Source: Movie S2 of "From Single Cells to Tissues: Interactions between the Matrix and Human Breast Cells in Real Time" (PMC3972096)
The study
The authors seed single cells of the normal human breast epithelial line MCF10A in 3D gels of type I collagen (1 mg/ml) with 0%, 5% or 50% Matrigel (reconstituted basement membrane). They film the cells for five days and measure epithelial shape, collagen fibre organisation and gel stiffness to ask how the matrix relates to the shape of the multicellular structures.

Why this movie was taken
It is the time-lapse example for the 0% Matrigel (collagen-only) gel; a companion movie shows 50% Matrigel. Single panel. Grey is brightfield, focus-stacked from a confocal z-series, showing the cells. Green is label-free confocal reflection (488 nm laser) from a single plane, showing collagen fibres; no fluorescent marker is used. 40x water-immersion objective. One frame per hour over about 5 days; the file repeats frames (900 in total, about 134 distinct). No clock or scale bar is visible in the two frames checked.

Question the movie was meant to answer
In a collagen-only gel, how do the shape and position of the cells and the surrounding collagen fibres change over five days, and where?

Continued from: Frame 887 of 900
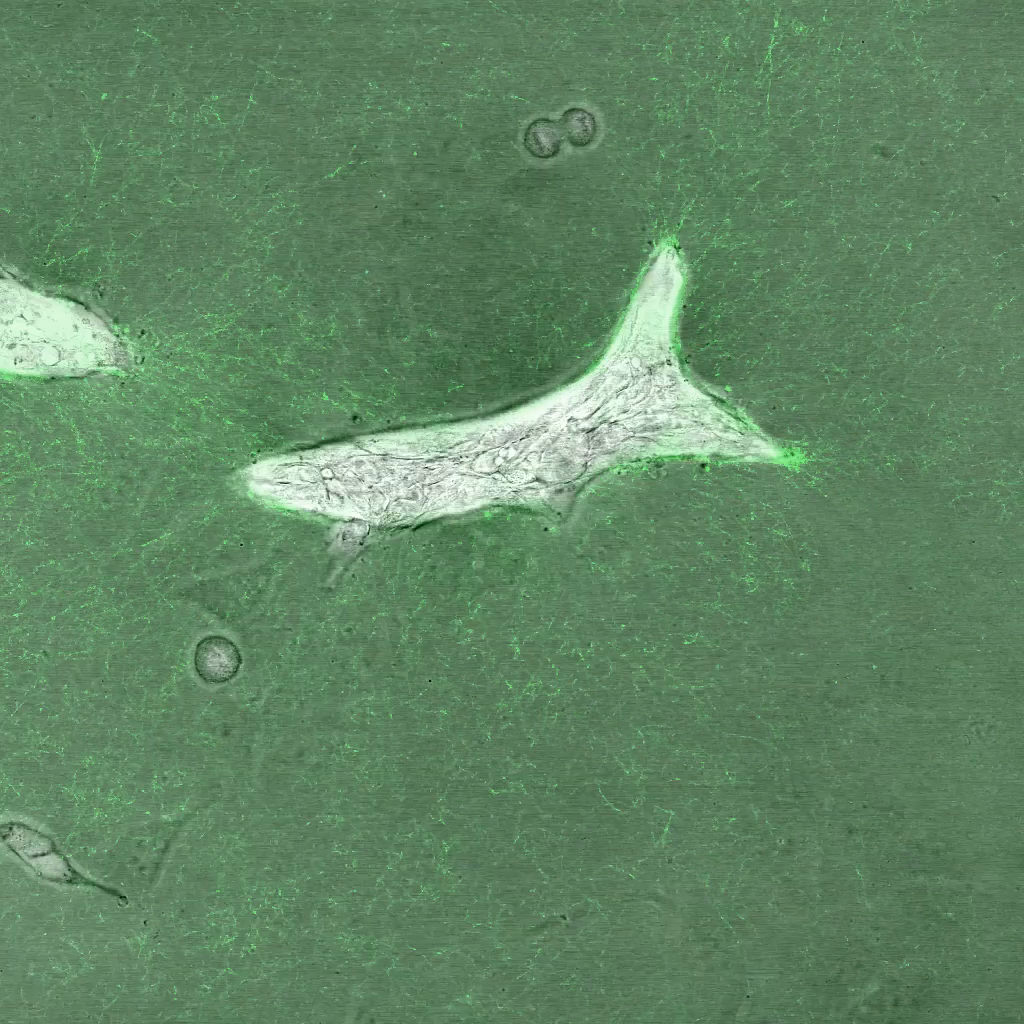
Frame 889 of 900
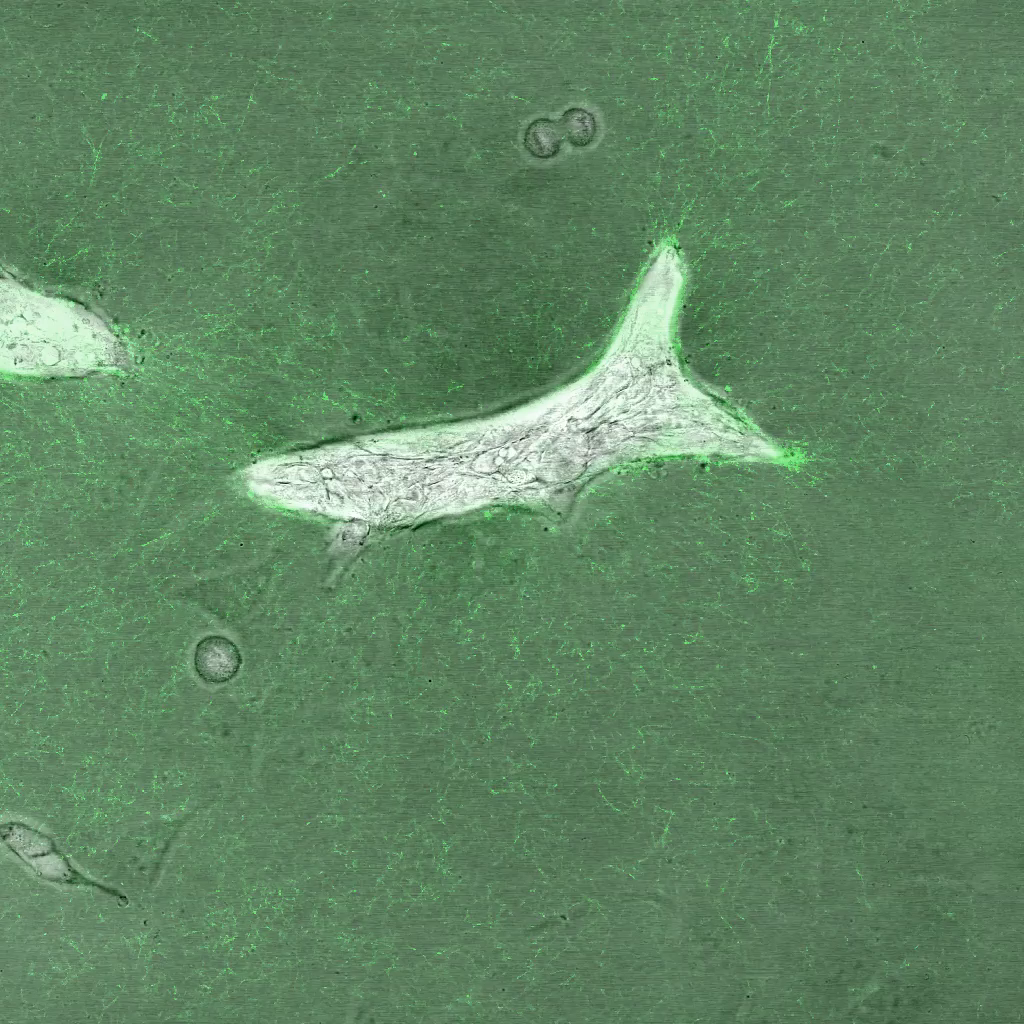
The cord, its neighbours and the collagen did not visibly change: all three arms, the internal lines, the touching round pair and the fibres at each tip are the same as before. Because the file repeats frames, this is most likely the same recorded time point. It therefore adds no evidence that the three-armed form is mechanically stable, or that the round pair has stopped separating or spreading.

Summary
MCF10A cells in pure collagen probably grip fibrils through integrins and pull with actomyosin. The fibres align, and the cells extend and re-anchor against them. The file holds 60 distinct images, one to two hours apart (hourly as stated, two-hourly if they span five days), so times are ranges.

The central cell stayed compact for the first seven intervals, gathering collagen at its rim before turning spindle-shaped amid radial fibres (frame 121; about 8-16 hours). It then stretched, retracted and lunged half a cell length toward its neighbour and back (frames 151-211), and by about 22-52 hours had become a thicker cord (frames 331-391). A side branch was established by about 37-74 hours and was longest around 44-88 hours (frames 557-673). The branch then shortened and thickened while the far end grew into a pointed arm, leaving a three-armed structure at the end (frame 887).

Growth probably came from division: projected area rose about twelvefold, rounded compartments recurred and internal borders accumulated, but no daughters were traced within the cord. In other work, single MCF10A cells in collagen proliferate into elongated, solid cords [PMC8550756]. Most spurs were temporary, whereas collagen-capped tips formed the final arms.

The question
The movie answers this partly. Shape change is clear: a compact ovoid (frame 1) became a spindle (167), a cord (391) and a branched structure about six times its starting length (673, 889). Growth was largely in place: once stage shifts are allowed for, the body kept returning to its starting site while its ends extended and retracted. The edge structure also became multicellular and elongated, with limited net advance.

Collagen began sparse and without direction. It became radial around the spindle out to about three starting cell lengths, then concentrated along the cord's flanks, at its tips and in the gap facing the edge structure; the broad radial field weakened as the branch grew. Single-plane reflection and changing brightness limit density comparisons, because the imaged gel layer often changed between images. The movie cannot show that alignment causes elongation. In the companion 50% Matrigel movie, a structure grew about fivefold in area yet stayed round, although nearby fibres also pointed radially at it, so radial collagen alone is not enough.

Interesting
1. The cord and edge structure developed dense, oriented collagen between their tips without touching (frames 557, 889), and their facing ends twice shifted in the same direction (frames 673-767). They may interact mechanically through shared fibres; contractile cells in fibrous gels can couple through such bands [PMC10400639]. I am moderately confident of the bridge, less so of communication. Laser-cutting it while tracking beads would show whether both tips recoil; longer imaging would show whether they change direction.

2. Lasting arms ended in dense collagen, while many spurs lacked it and withdrew (frames 673, 767, 889). Gathered collagen might stabilise an arm, as the collagen cage around human mammary organoid branches is thought to do [PMC8115695], or long-lived arms might simply gather more. Confidence is moderate, since spurs may lie outside the reflection plane. Full reflection stacks with reversible myosin inhibition, plus local collagen cutting, could separate these.

3. A touching pair of round cells and a single round cell near the cord, seen only in the last image, showed no local collagen remodelling (frame 889). They may be dividing, detached or weakly adhesive. Confidence is low. Nuclear and viability markers, with integrin staining, would distinguish these and reveal whether neighbours differ in adhesion.

